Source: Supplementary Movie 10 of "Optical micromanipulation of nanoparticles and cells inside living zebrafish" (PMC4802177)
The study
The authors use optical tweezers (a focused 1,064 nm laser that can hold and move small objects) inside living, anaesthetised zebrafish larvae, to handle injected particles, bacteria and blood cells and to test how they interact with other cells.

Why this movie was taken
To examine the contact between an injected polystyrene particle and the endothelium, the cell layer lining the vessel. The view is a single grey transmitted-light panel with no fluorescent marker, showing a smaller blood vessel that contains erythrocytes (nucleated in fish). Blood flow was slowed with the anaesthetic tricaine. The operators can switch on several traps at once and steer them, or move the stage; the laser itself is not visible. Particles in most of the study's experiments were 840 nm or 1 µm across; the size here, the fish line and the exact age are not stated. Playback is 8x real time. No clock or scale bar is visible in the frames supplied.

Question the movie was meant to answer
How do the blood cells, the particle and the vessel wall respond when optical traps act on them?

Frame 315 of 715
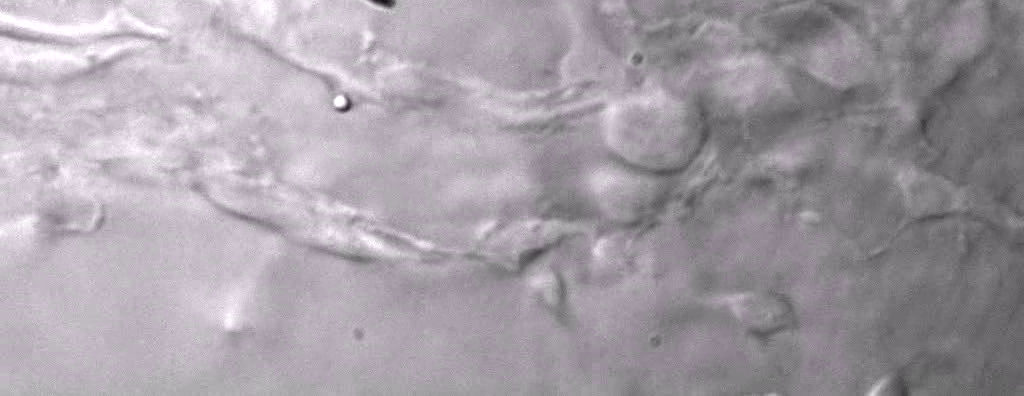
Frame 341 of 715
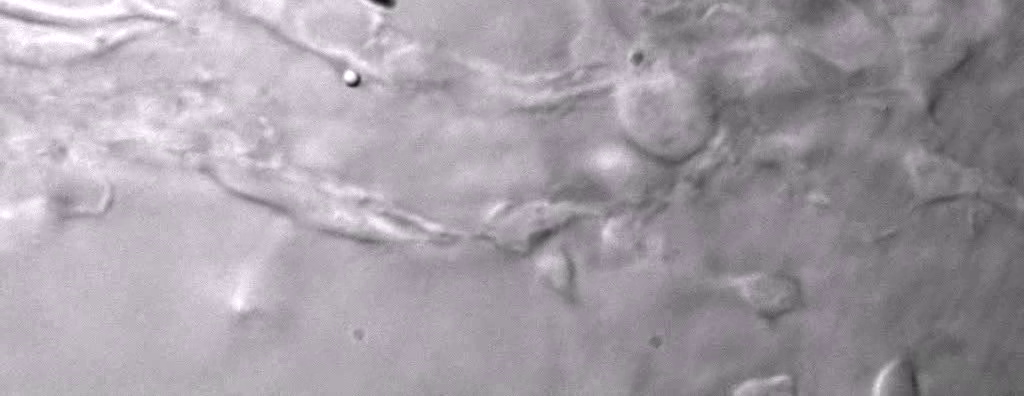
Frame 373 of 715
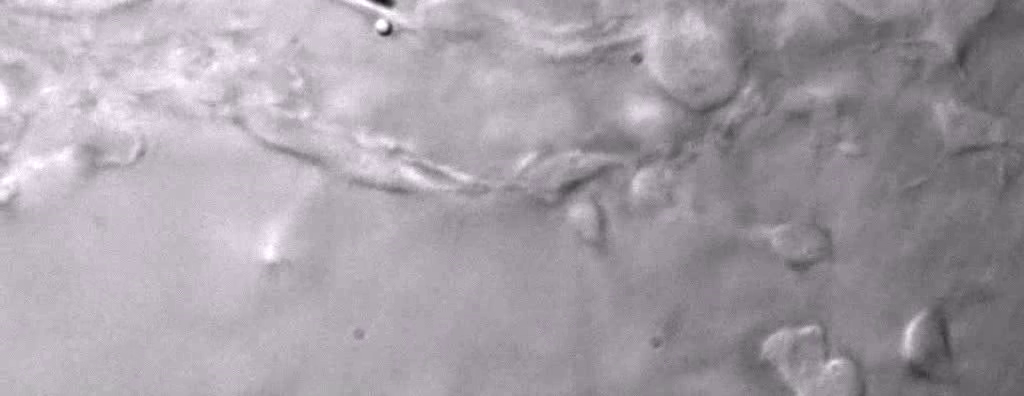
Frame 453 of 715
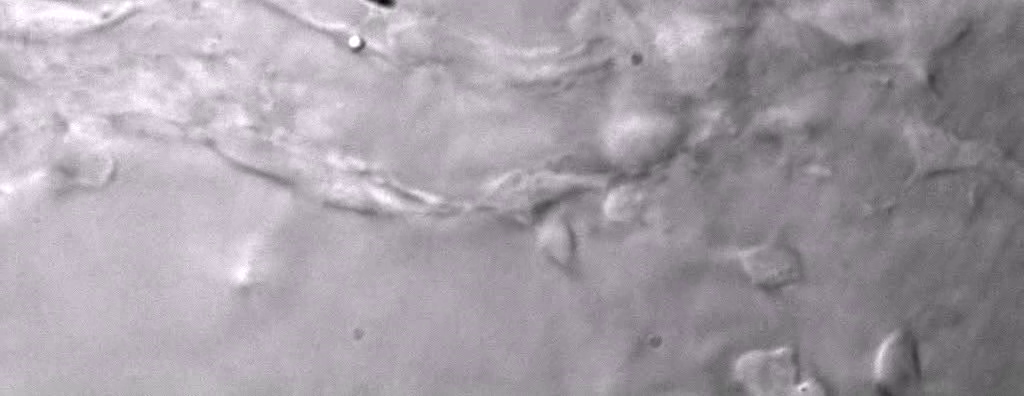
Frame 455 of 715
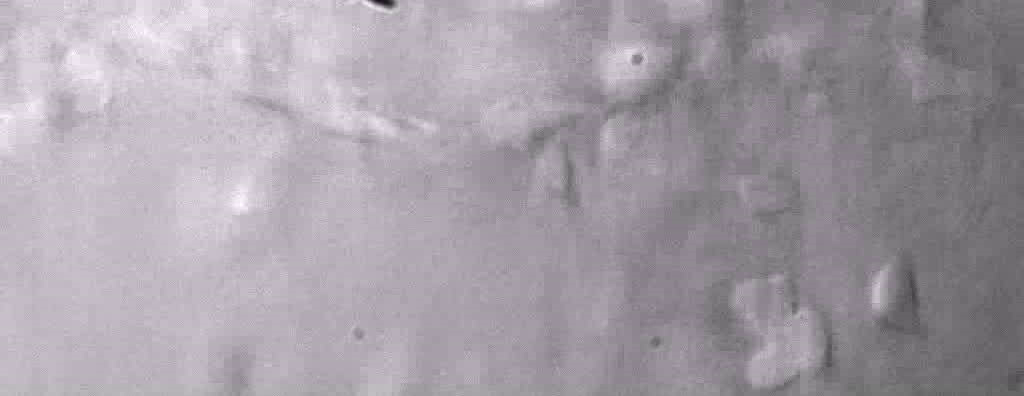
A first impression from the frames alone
Same bead, two outcomes: the wall wins the first pull, the trap wins the second. Seen: in the first pull the wall forms a short cone and the bead returns to the wall at about 335-341, after roughly one diameter of stretch. In the second pull the bead stays put while the wall recedes about five diameters. Inference: the first pull may have met a broad patch anchored to the cytoskeleton and the second a smaller or detached patch that flows into a tube. The first pull may therefore have weakened membrane-cortex attachment. Different laser power, pulling speed or direction, or deliberate release, would explain it equally well.

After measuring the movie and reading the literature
Same bead slips first pull, tethers on second
In one fish, a laser-held bead stuck to a vessel wall was dragged out of the laser's grip on the first pull but stayed held on the second while the wall drew out into a thin strand; the two pulls started under different conditions, so the movie cannot show that the first pull weakened the wall.

This rests on one bead in one fish, pulled twice. The decisive tests, a laser log or repeated pulls at fixed settings, cannot be run here. So the contrast is seen, and its cause is untested.

At first capture (frames 239-243) the dark bead jumps about 11 px along the vessel wall and turns white while the tissue looks unchanged. It then sits at a fixed screen point while the tissue beats. Held, it follows 17% of the wall's heartbeat motion; untrapped, it follows almost all of it, so the measure tells held from free.

In the first pull the stage moves the wall away. The bead yields in steps, is dragged 12 px at frame 329, falls back, and is lost at 335, after about one bead diameter of stretch. It then springs back towards the wall. This looks like a trap losing a contest, although a switch-off at the instant of slip is not excluded.

In the second pull the bead, recaptured at the same screen point, stays within 2 px for all 56 frames read, while the wall recedes more than 80 px and a dark strand appears. Pull speed was similar.

The reader's idea, that the first pull weakened the link between membrane and cell cortex, cannot be tested. Coupling had already fallen to about half before the second pull, and the difference holds in all nine analysis variants, though one shorter window overlaps. A stiffer trap or a softer contact would both do this. Several findings count against a simple reading. Fewer cells stood at the fence. Focus and geometry had changed. The second pull began with a slow preload. The bead's offset in the second pull points the wrong way, so it cannot be read as force. The bead slid at both captures, so sliding is not damage. In another cell type, consecutive pulls showed no change.

The one comparable movie opened, Movie 3, has a single successful pull with snap-back and cannot test order.

Figure 3a shows only the successful pull, and the text omits the failure. The authors already explain stuck versus tethered beads by contact area setting a threshold force, and cultured-cell work shows the same threshold. What remains new is one undescribed failed pull before a tether: a known kind of event. A true history effect stays possible, at about 12%.

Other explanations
Shares overlap; several may act together.

(1) Stronger trap in pull 2 (power raised or the time-shared fence reduced), about 40%. For: lower coupling before pulling; two cells at the fence early in pull 1, one in pull 2; powers from 100 mW to 3 W used in the study, one beam multiplexed. Against: no log; a separate piezo-mirror beam exists, so the bead trap need not share power.

(2) Contact changed by earlier handling (peeling, rolling, weaker membrane-cortex link), about 30%. For: the bead slid about 11 px along the wall at first capture and did not return to its dark image after release. Against: the slide happened at first capture, before any pull; the bead recovered to within about 1-3 px after pull 1; consecutive pulls gave no change in another cell type.

(3) Changed focus, stage height or preload, about 25% as main cause. Directly seen.

(4) Laser off at 335, about 10%. Against: stepwise slip with recovery. The fence erythrocyte moves with tissue before and after 335, so it gives no on/off clue.

(5) Faster first pull, under 5%: speeds similar.

(6) Tracking artefact: rejected, patches agree and untrapped coupling is about 1.

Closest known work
NEAREST, opened: PMC4802177 (source). Stuck and tethered outcomes across different beads, explained by adhesion area. What is left as new is only the undescribed first failed pull and its contrast with the second pull of the same bead, n = 1.

PMC3701085 (opened): optical tweezers on cultured cells; force rises to a maximum set by patch radius, then drops to a lower tether force. Same threshold; not in vivo, and no escape followed by a second pull in the passages read.

PMC3656870 (opened): atomic force microscopy on THP-1 monocytes; no change in cytoskeleton-anchored or membrane-tethered links over consecutive measurements about 20 s apart. Counts against a lasting first-pull effect; different cell and specific bonds.

PMC8230032 (opened): review; crossover to a tether when the membrane separates from the cytoskeleton, depending on method and speed.

PMC3625223 (endothelial tethers by atomic force microscopy): search hit only, not opened.

8 searches of titles and abstracts found no paper comparing first and second pulls of one bead in vivo; that is a limited search.

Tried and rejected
Laser-off at 335 as main cause: stepwise slip with recovery makes it unlikely. Fence erythrocyte as laser on/off witness: uninformative. Drift: patches agree. Speed: similar. Force reading of the bead offset: dropped, because in pull 2 it has the wrong sign and there is no calibration. The 11 px slide at recapture as proof of weakening: dropped, an equal slide occurred at first capture. Short-window coupling was ambiguous, so it was pooled and bootstrapped with three references and three filters. First automatic track in s4 lost the bead after about frame 510; redone and checked by eye. The earlier draft said 9 searches; the count is 8.

